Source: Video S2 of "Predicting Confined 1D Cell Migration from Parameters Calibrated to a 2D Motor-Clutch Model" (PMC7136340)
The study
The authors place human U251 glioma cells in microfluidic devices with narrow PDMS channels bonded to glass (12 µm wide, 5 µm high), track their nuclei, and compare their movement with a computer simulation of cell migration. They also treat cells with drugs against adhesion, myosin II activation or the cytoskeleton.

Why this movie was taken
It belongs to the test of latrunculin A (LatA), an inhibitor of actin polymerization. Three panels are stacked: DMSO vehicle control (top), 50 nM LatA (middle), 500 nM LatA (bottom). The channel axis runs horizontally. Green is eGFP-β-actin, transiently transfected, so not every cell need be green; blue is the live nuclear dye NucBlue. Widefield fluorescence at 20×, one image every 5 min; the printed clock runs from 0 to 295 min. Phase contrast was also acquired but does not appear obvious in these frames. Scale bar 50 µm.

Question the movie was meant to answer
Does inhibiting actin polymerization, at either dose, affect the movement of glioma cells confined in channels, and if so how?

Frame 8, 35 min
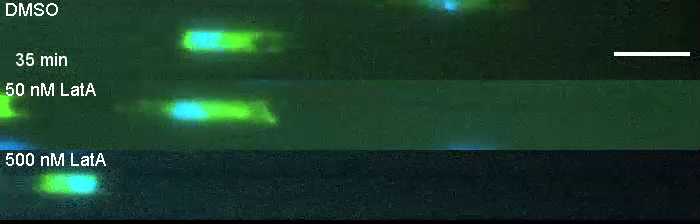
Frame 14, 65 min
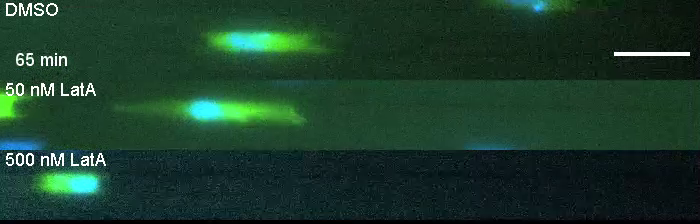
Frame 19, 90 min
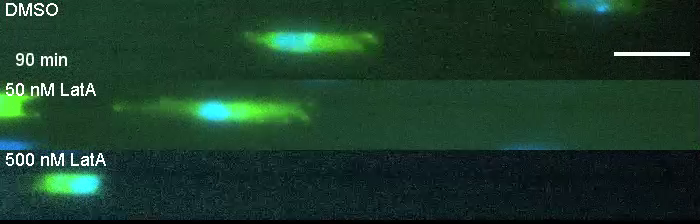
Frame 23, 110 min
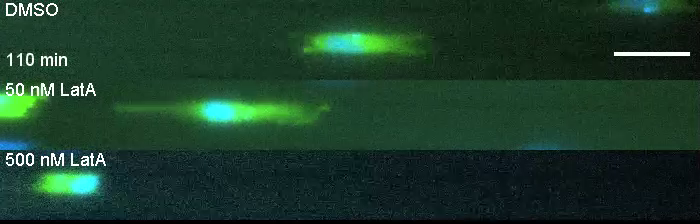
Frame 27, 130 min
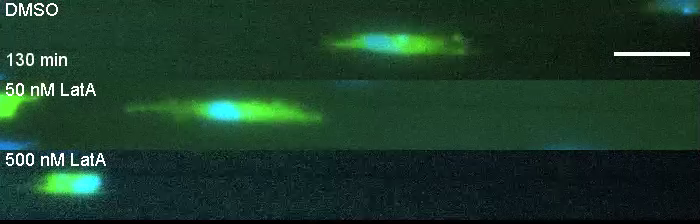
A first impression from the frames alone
Control release cycle may be timed by a clock rather than by distance: about five roughly hourly fast phases with unequal strides. The nucleus is fastest near 40, 95, 155 and 210 min, and Note 12 adds a burst just before 275 min, so a fifth event falls close to the time the earlier spacing predicts. The intervals are about 55-65 min, but the nucleus travels roughly 65 µm between the first two bursts and roughly 90-95 µm in each of the next two intervals. If the rear simply failed at a fixed stretch, a faster front should shorten the cycle. A steadier time than distance hints at a timer such as RhoA/ROCK pulses, calcium or an adhesion-maturation time. A stochastic motor-clutch cell is not obviously expected to beat this regularly. This is one cell with few cycles, and the last event is partly outside the imaged region.

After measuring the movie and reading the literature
One cell's hourly lurches: no clock shown
One untreated brain-tumour cell in a narrow channel lurched forward about once an hour, but it had stretched to a similar length before each of the four lurches that could be measured, so its rhythm alone cannot show an internal timer.

Two tests needed to separate a timer from a stretch limit are missing: many control cells followed through several releases, and a reporter of RhoA or adhesion. A third, predicting each release from length or from elapsed time, was run and ended level, each rule nearer in 3 of 6 predictions. What follows is about one cell.

That cell does move in cycles. Its nucleus is fastest at 37.5, 92.5, 152.5 and about 205 min, at 2.5-3.5 µm/min, with near-stalls between. The three complete intervals are 55, 60 and 55 min. The rear surges a fifth time at 272.5 min, making rear intervals 60, 50, 60, 70 min, but the front has by then left the image. Speed is correlated with itself at 55-60 and 115 min beyond first-order noise (p = 0.0004). Each burst is a change of shape, so stage movement cannot make it. One fast frame of the neighbour coincides with the first burst, but the neighbour is slow at the second.

The contrast between time and distance is weak. Strides are 60, 101, 89 µm by nuclear peaks but 70, 85, 97 µm by burst centroids. Stride is also the wrong distance: a rear that fails at a set stretch should repeat the cell's length. In 4 of 4 measurable bursts length before release was similar, with CV about 0.02 at four of seven thresholds, 0.05-0.06 at two and 0.12 at one. Length therefore repeats about as tightly as time.

Several results lean towards a timer. The length rule missed badly in one cycle at each threshold, and clock-free toy runs are usually less regular than this cell, matching it in 10-23% of runs at mild noise.

One result leans away. In Video S1 a control cell shows the same snap and nuclear jump, but about 140 min apart over about 100 µm. Of three control cells tracked, one shows the hour.

The source paper says few cells were saltatory and reports only motility and velocity for this experiment. The nearest paper opened, a review of migration on lanes, already describes an oscillating rear behind a steady front with clutch stick-slip as mechanism, and its references include a 2022 paper on a molecular clock in confined migration that I could not open.

Verdict: seen, a regular release cycle in one cell; untested, its cause. Stretch-and-release is the simpler reading, the timer is not excluded, and nothing here is specific to it.

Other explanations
1. Internal timer (RhoA/ROCK, calcium). For: intervals 50-70 min, strong autocorrelation, timing tighter than most clock-free toy runs, and the clock rule nearer in 3 of 6 predictions. Against: 1 of 3 control cells shows the hour; Video S1 has about 140 min; length repeats about as tightly as time. No signal was imaged, so the mechanism is untested. About 15%.
2. Both: load-dependent failure plus adhesion ageing. For: length flattens before release; mixed prediction. Against: nothing direct; no adhesion marker. About 15%.
3. Chance regularity. For 3 intervals (CV at or below 0.066) P is 0.005-0.021 under random or shifted-random intervals, 0.07 if intervals vary with CV 0.25; for 4 intervals (CV at or below 0.11) 0.001-0.025 and 0.10. About 5%.
4. Stage movement or compression: rejected for the bursts, since the cell changes shape. Dimming (green 171 to about 95) does affect length thresholds.

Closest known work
Nearest opened: PMC11062138 (passages), a review of cells on one-dimensional lanes. Same: a 'moving oscillatory' state, back edge oscillating while the front moves almost steadily, with clutch stick-slip models; it cites a glioma study (Monzo 2016) for such dynamics. Differs: adhesive lanes, not closed channels. What is left as new here is only a measured instance in one U251 cell in a channel: intervals, strides and length before release.
Lee et al 2022, 'A molecular clock controls periodically driven cell migration in confined spaces': title seen only in that review's references, not found in the open collection; the timer idea is thus already in print.
PMC6941913 (Hennig) and PMC4831879 (tried for Monzo, whose id in the review is PMC4831879): not open.
PMC6627020 (passages): speed peaks from nuclear recoil in tight pores, absent in 75 µm² pores.
PMC7984637 (passages): RhoA models of rear retraction with bursts or oscillation, 3D matrix.
PMC9395190 (passages): contraction cycles of about 8 min.
PMC7380942 (abstract only): RhoA/Rac1 waves.

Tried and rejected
Stride as the test of a stretch limit: rejected, it includes rear creep and front advance. 'Time steadier than distance': rejected, since length before release repeats about as tightly. 'Length wins': rejected, prediction level at 3 of 6 each. Stage jump and compression: rejected. Neighbour as a second timed cell: too cropped. 50 nM LatA nucleus: no comparable bursts. Not run: the published simulator, cell length before the two Video S1 releases, and any formal correlation between neighbour and tracked cell. Not possible here: more control cells with several releases, finer time steps, RhoA or adhesion reporters.

